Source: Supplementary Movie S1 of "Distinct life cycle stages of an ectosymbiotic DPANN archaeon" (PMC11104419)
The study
The authors use live-cell light microscopy and cryo-electron tomography to characterise, at the single-cell level, the ectosymbiosis between the DPANN archaeon Nanobdella aerobiophila (Na) and its archaeal host Metallosphaera sedula.

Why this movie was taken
It is the live-imaging part of the basic description of the co-culture. No genetic change, drug or fluorescent marker is mentioned. Na was previously described as small cocci (0.2–0.5 µm) and the host as larger cocci (0.8–1.6 µm). The co-culture, at an early exponential time-point, was imaged with a 100x oil objective on a stage heated to 65 °C. Single grayscale panel; the grayscale was inverted for image analysis, and it is not stated whether the displayed version is inverted. Coloured lines are software (TrackMate) tracks of selected Na cells; the meaning of the individual colours is not stated. One frame per 0.6 s for about 5 min; printed clock (min:s) runs from 00:00 to 04:54. Scale bar 10 µm.

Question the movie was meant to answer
How do Na cells, in particular those not attached to a host, behave over a few minutes in live co-culture at growth temperature?

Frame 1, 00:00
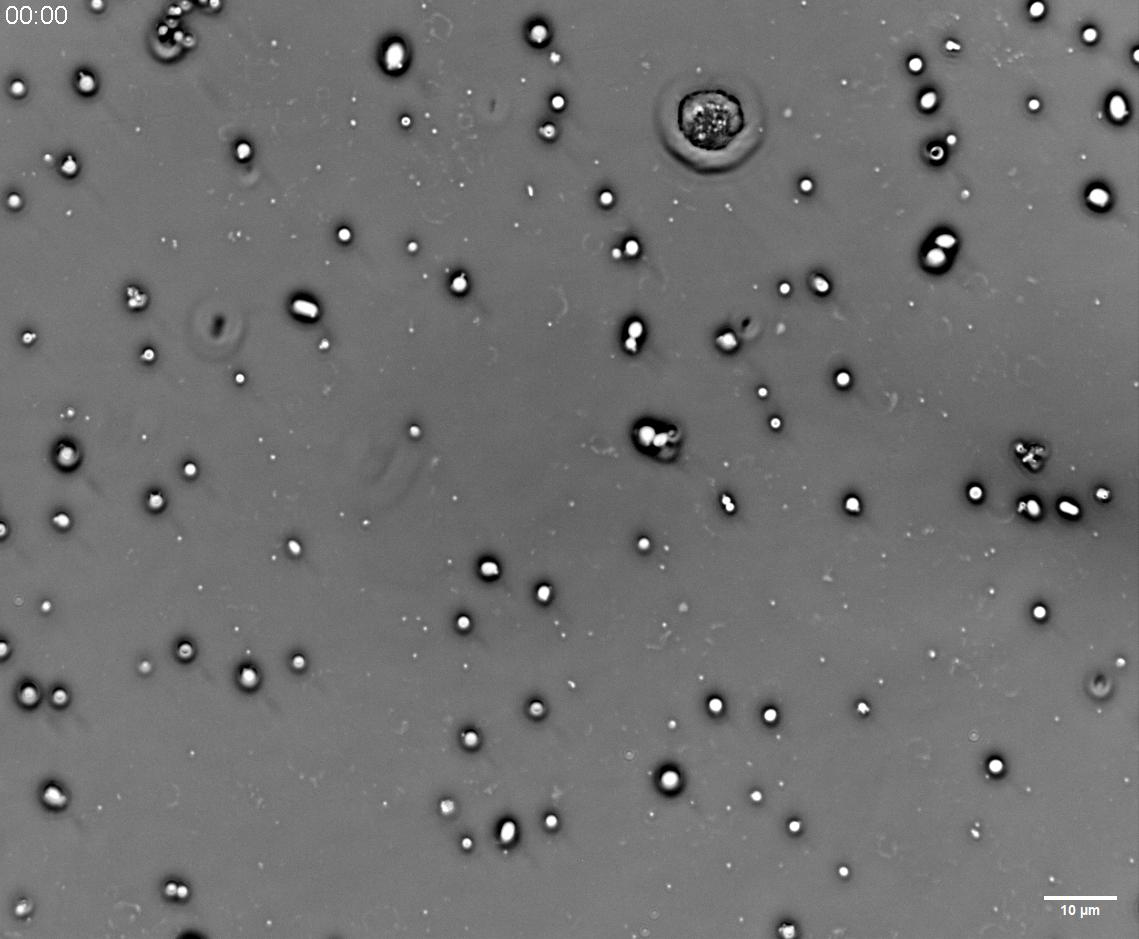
This is a culture of two archaea living as partners. *Metallosphaera sedula*, the host, is a thermoacidophile that can live alone. Nanobdella (Na) is a DPANN archaeon; known members of this group have reduced genomes lacking many biosynthetic pathways, so they generally need host contact to obtain metabolites and grow. An Na cell that is off a host must therefore find one, whether by drifting, swimming or staying put until a host arrives. The movie will follow such cells at 65 °C. At that temperature, a particle this small suspended freely should diffuse a few micrometres between frames, so displacement alone will not prove motility; persistent, directed runs would be stronger evidence.

At this moment the hosts are dispersed, mostly as single large cocci, with some elongated or paired cells that may be dividing or merely touching. Far smaller dots lie between them, many several micrometres from any host, and these are the candidate free Na cells. Others sit against host surfaces, as expected for attached symbionts, though one frame cannot separate attachment from chance proximity. Some dots could equally be vesicles or cell fragments. The much larger granular body is unidentified, perhaps an aggregate. No tracks are drawn yet, and a still image says nothing about movement.

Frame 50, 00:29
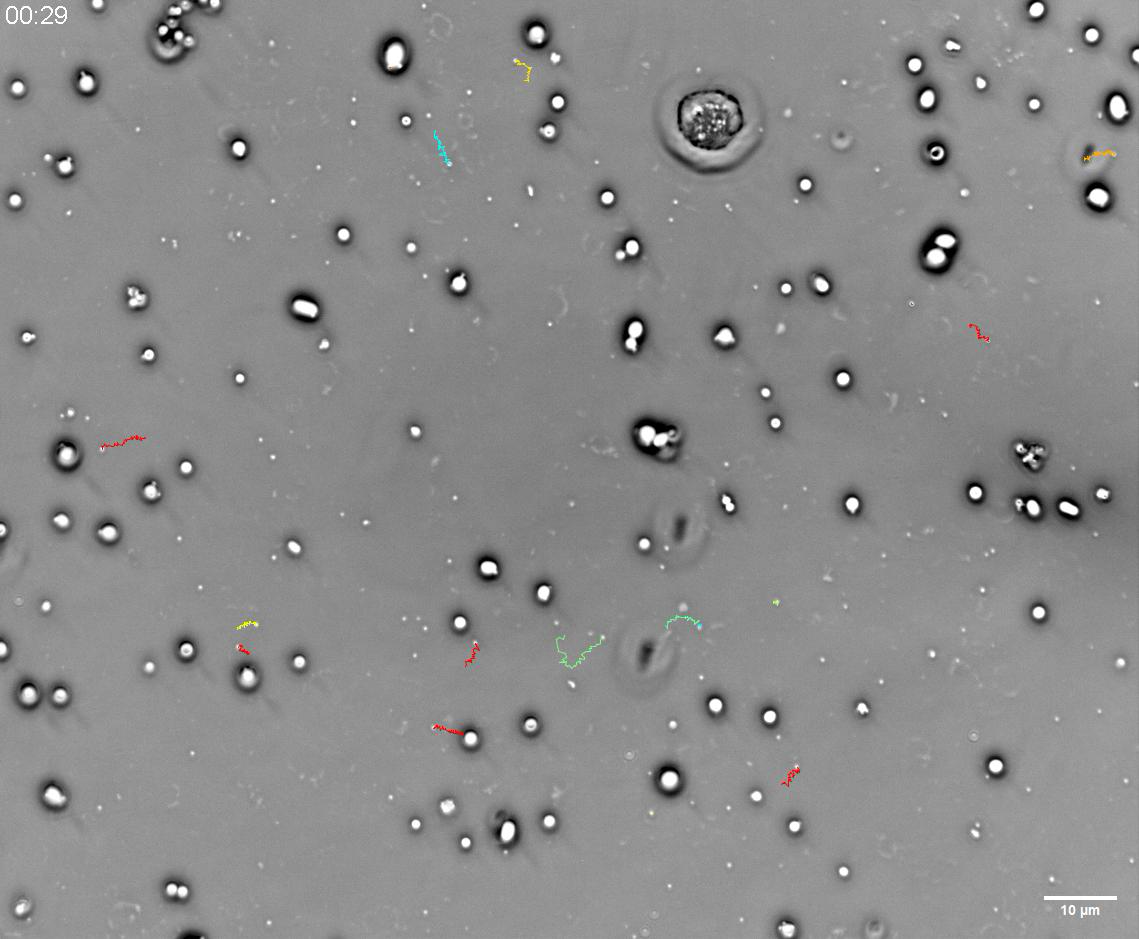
Some free Na cells are creeping slowly across the glass, while others stay in place. The travelling cells cover about 2 to 11 µm of path in 29 s, roughly 0.1–0.4 µm/s. One turns through a wide V, another follows an arc, and another heads steadily toward a large host without reaching it. Their headings differ and most neighbouring dots and hosts hold position, which argues against flow or stage drift.

These displacements are smaller than free diffusion would give, so the cells are probably held at the surface. Blurred bodies that come and go between frames, by contrast, look like cells suspended above it. Persistent runs with small jitter suggest active surface motility, perhaps by extending and retracting pili as in other twitching archaea, but no filaments are visible here; tethered or hindered diffusion is not excluded.

One tracked Na cell starts at a host's edge and ends about 4 µm away. It left that host's vicinity, though whether it had been attached is unknown.

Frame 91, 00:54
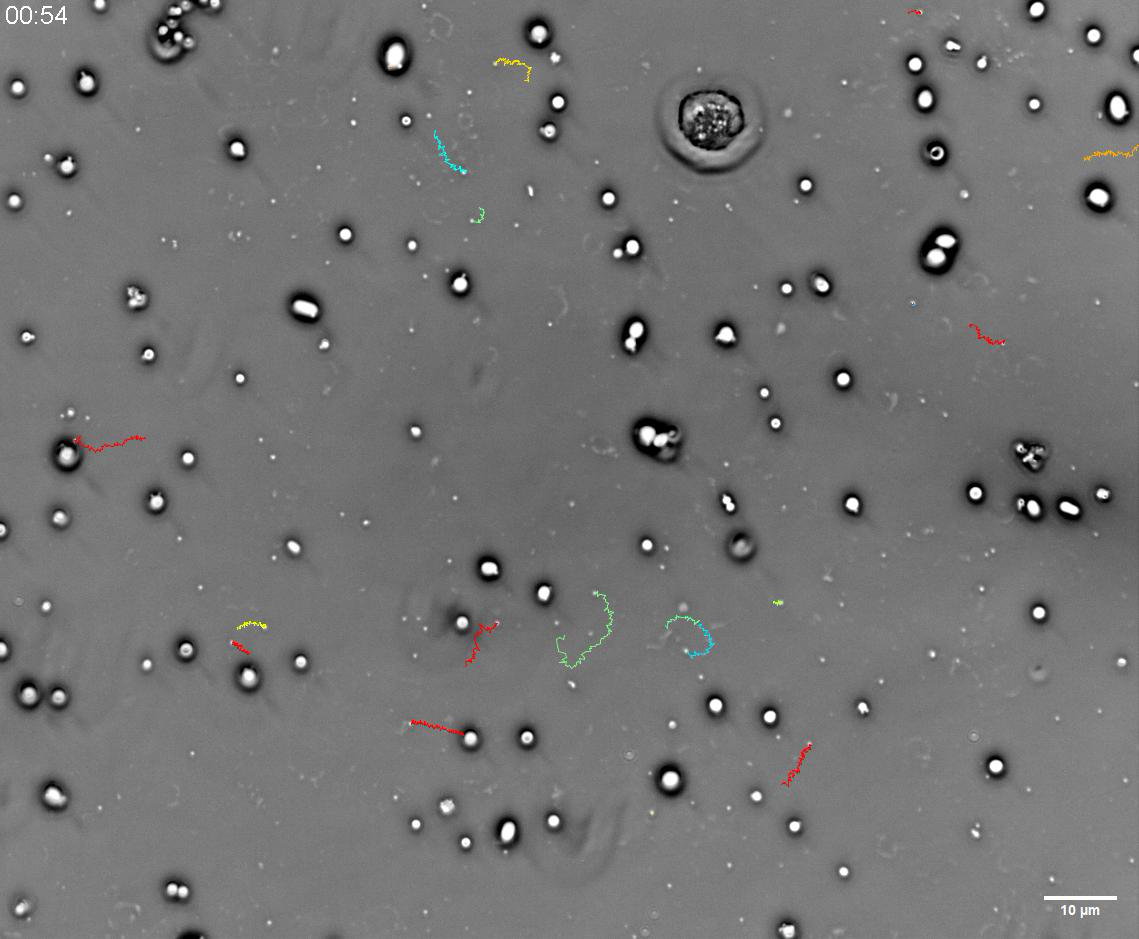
One crawling Na cell now reaches a host: the symbiont that was closing on the large coccus covers the remaining 4 µm or so and ends at its edge. This could be the first contact of an attachment, but one touch does not establish binding.

Another Na cell passes within 1–2 µm of a different host and keeps going, so proximity alone does not ensure capture, and the approach may be chance rather than sensing. The cell that left a host keeps moving away, nearly straight, to about 7 µm.

The V-shaped and arcing paths both bend further, the latter curling back on itself. Speeds remain roughly 0.1–0.3 µm/s, with little retracing, while one tracked dot stays put. Sustained curved and straight paths in different directions strengthen the case for active surface motility over drift, probably driven by surface filaments too thin to see here.

Hosts seem only loosely held: one near the contacted coccus has disappeared from the focal plane.

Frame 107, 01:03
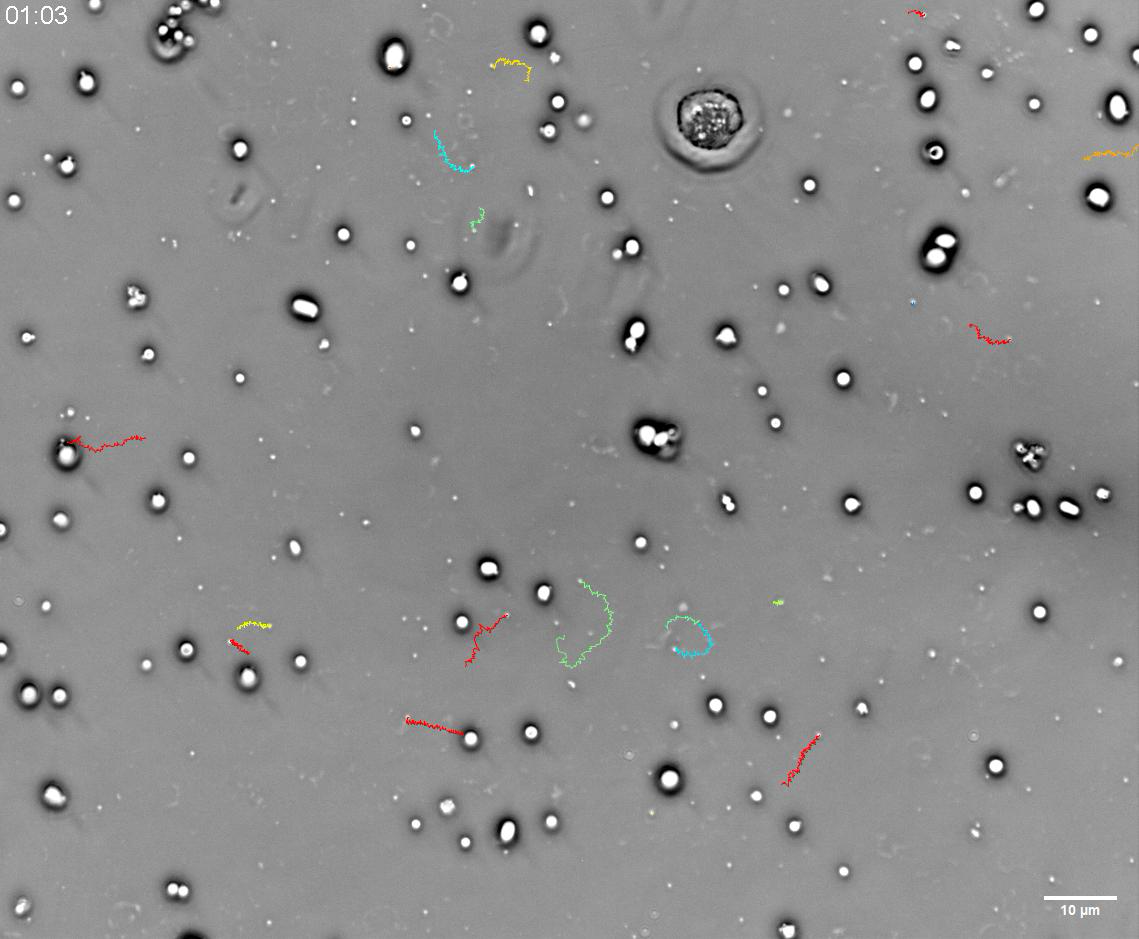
The Na cell that reached the large host does not stop there. Over 9 s it moves steadily nearly 2 µm along the host's upper edge, about 0.2 µm/s, which is its pace on open glass. Such an even transit gives no sign of capture; crawling over the host surface and passing beside it on the glass would look alike. A smaller knob on the same host, present since the start and perhaps an attached symbiont, keeps its place as the cell comes up to it.

Other free Na cells keep crawling, the faster ones covering about 1.5–2.5 µm (roughly 0.2–0.3 µm/s). The arcing cell has curled until it is only about 3 µm from where it began, so sustained travel does not always carry a cell far. The V-path cell continues to turn and is now within about 5 µm of a host. The cell that left a host has slowed to about 0.1 µm/s, while two tracked dots barely move, so activity differs between cells in the same medium, which drift cannot readily explain.

Hosts on the glass jiggle by up to about 1 µm but return no net travel, as if tethered. Blurred hosts cross within a second or two, showing what cells suspended above the surface do: the crawling Na cells are far slower and more persistent.

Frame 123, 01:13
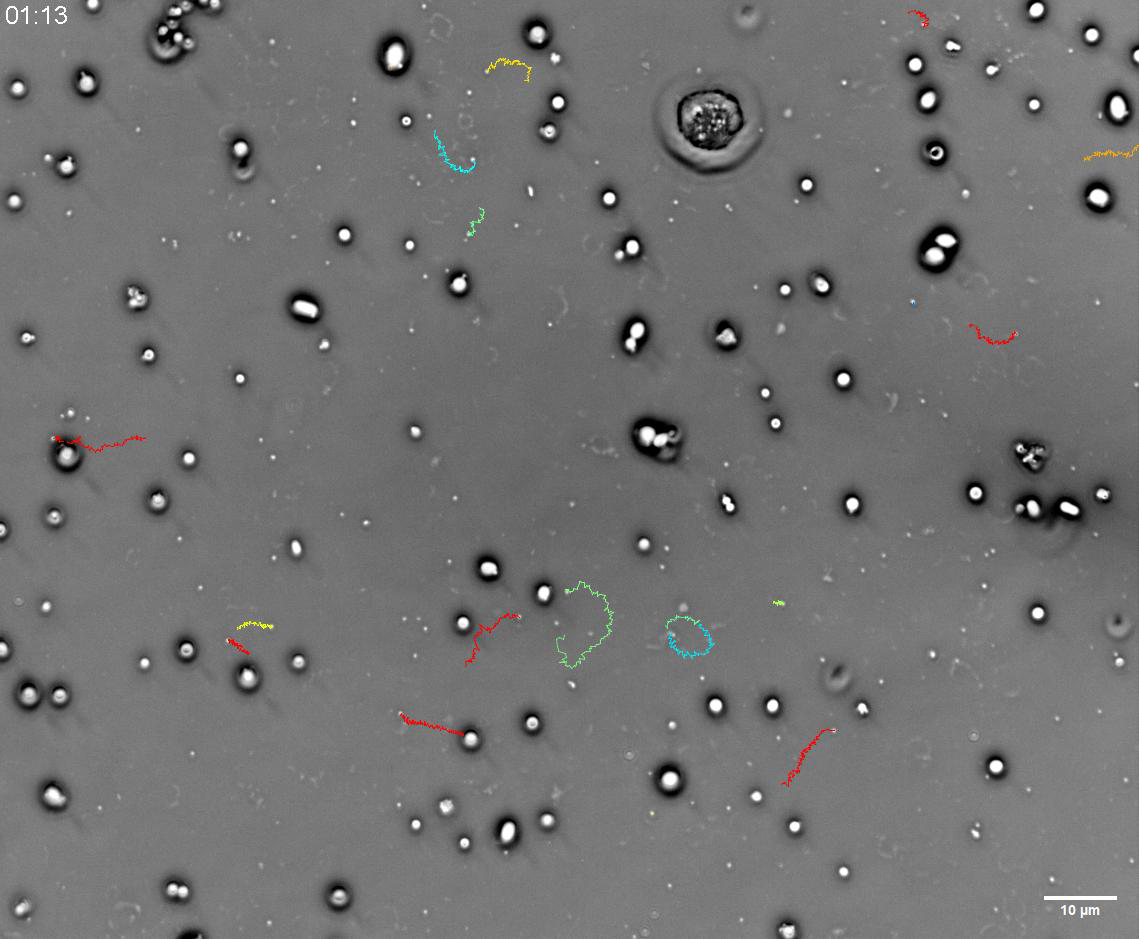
The Na cell that reached the large host keeps moving past it. Over about 10 s it goes about 1 µm further along the upper edge and now sits on the far side, still beside the host. It may be crawling over the host surface, or simply passing the host on the glass.

The arcing cell has almost closed a loop about 6 µm across, returning to within roughly 1 µm of its start. Turning in one sense for so long is hard to get from diffusion or flow, and suggests an asymmetry in whatever propels or holds the cell, though that machinery remains unseen. The V-path cell curves to about 2 µm from a host's edge without contact. The cell that left a host continues slowly outward, to about 9–10 µm.

Meanwhile a new host has come into focus, so suspended hosts can also arrive near free Na cells.

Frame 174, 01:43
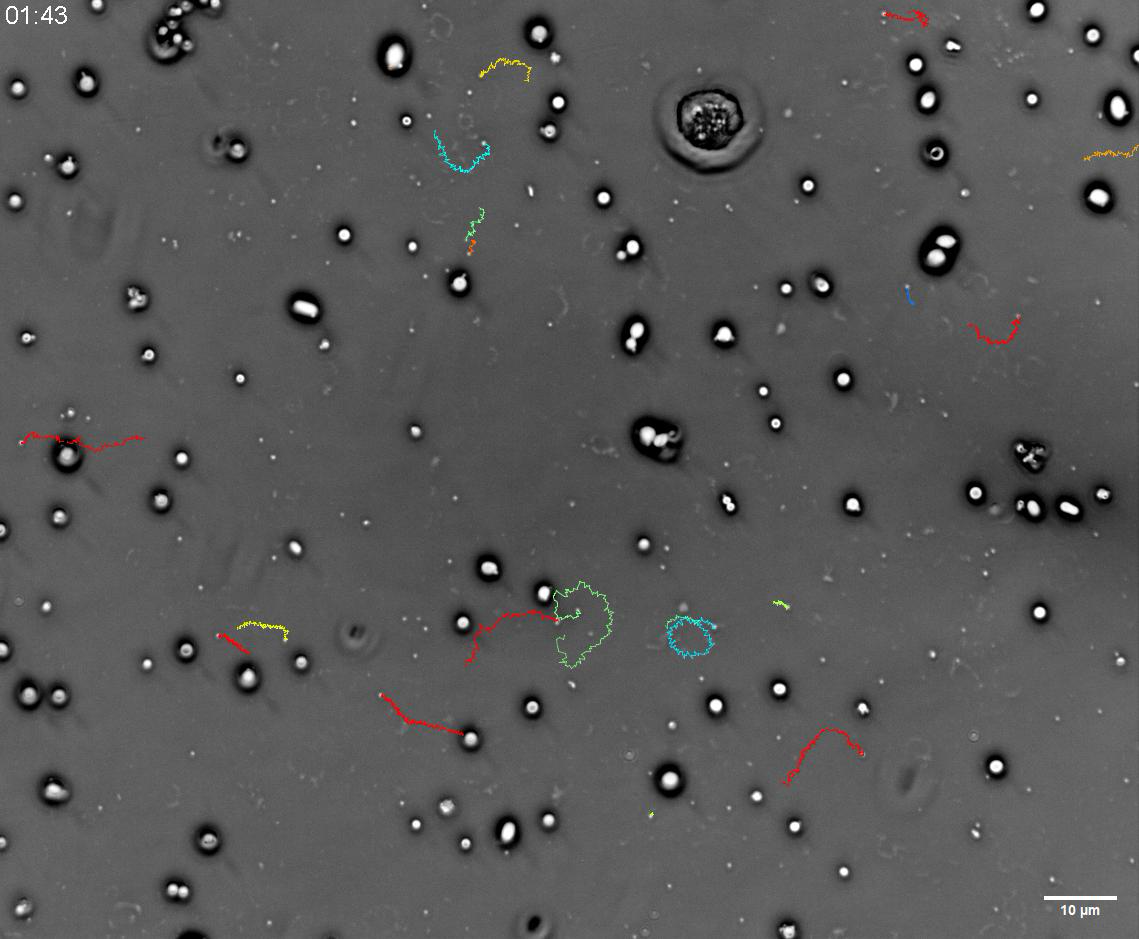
The free Na cells visit hosts without staying. The symbiont that moved along the large coccus has kept going and is now about 6 µm from its centre, so contact lasted seconds; it may have crossed the host or simply passed on the glass. The V-path cell likewise comes to the edge of a smaller host, curves away and doubles back inside its own loop. Touching is evidently not enough for capture here, perhaps because stable binding needs particular surface structures or a receptive host.

The looping cell passes its starting point and begins what looks like a second lap in the same sense, strengthening the case for asymmetric propulsion or surface anchoring. The cell that left a host continues to about 12 µm, and another turns sharply, both at about 0.1–0.2 µm/s.

Two hosts shift by 2–3 µm, so their tethering is looser than I described, while others enter or leave focus.

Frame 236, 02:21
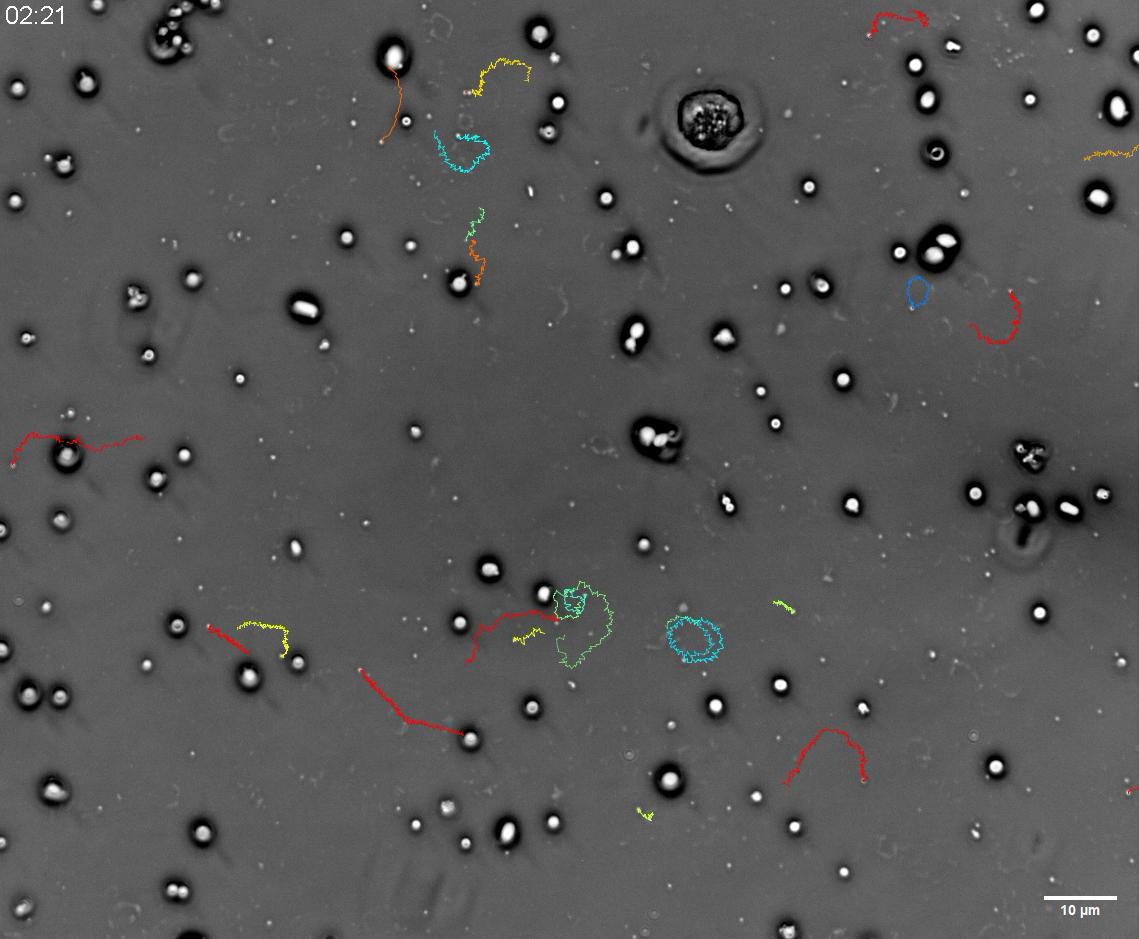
An Na cell that had been sitting on a host comes off it and becomes a free crawler. Two Na-sized knobs have sat at one end of this large, elongated host since the first frame; at about 02:03, after some two minutes in place, one leaves within a single frame interval while its neighbour stays. This is the clearest detachment so far, of what was probably an attached symbiont. It then travels about 10–11 µm along a smooth, shallow curve by 02:21, averaging about 0.6 µm/s, while most others stay near 0.1–0.2 µm/s. Its direct path suggests a stronger drive or fewer surface snags, and argues against diffusion.

The looping cell has covered about three-quarters of a second, slightly shifted lap, another closes a 3–4 µm loop beside a paired host, and the V-path cell circles tightly close to its host without staying. Tracks curl in both senses, so neither a shared current nor one fixed handedness of propulsion explains them; local anchoring is a possible cause.

Two more Na cells reach or nearly reach host edges; whether they bind is open. The earlier leaver is now about 17 µm away.

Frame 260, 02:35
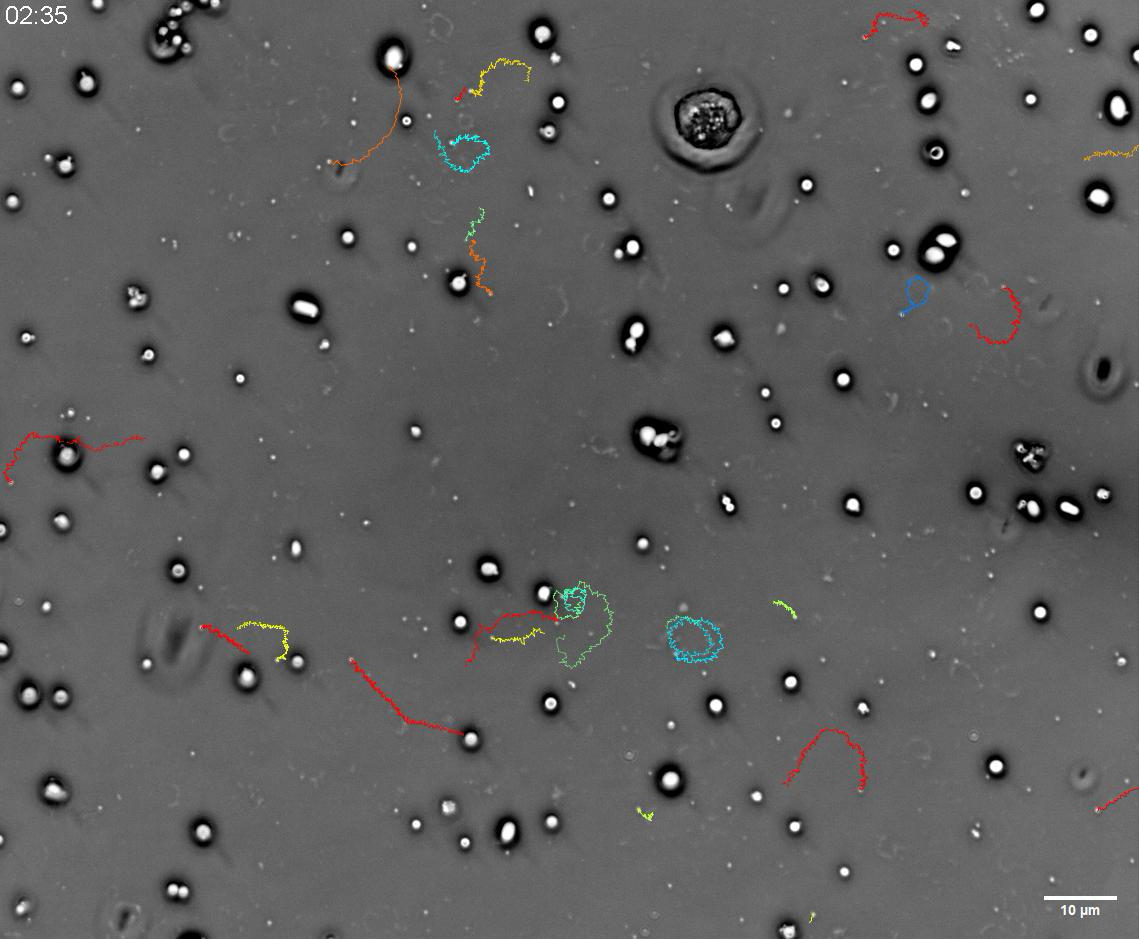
Most free Na cells keep crawling past or away from hosts. The fast Na cell that came off the large host covers roughly another 8 µm at about 0.5–0.6 µm/s, close to its pace on departure. It bends smoothly through more than a right angle in one sense, and hosts suspended above the glass cross the field in seconds without carrying it along. That supports self-propulsion, although what drives the cell is still not visible.

One of the two cells that had just come up to a host moves about 2 µm past it. The other lingers beside its host, which is too little to call binding.

The cell that closed a small loop near the paired host exits along a new heading, so circling is not a fixed state. Perhaps one anchor or filament dominates for a while, then lets go. Another Na cell has crawled about 5 µm further into view, at roughly 0.35 µm/s.

Two hosts shift about 1.5–3 µm and remain in focus, consistent with loose tethering.

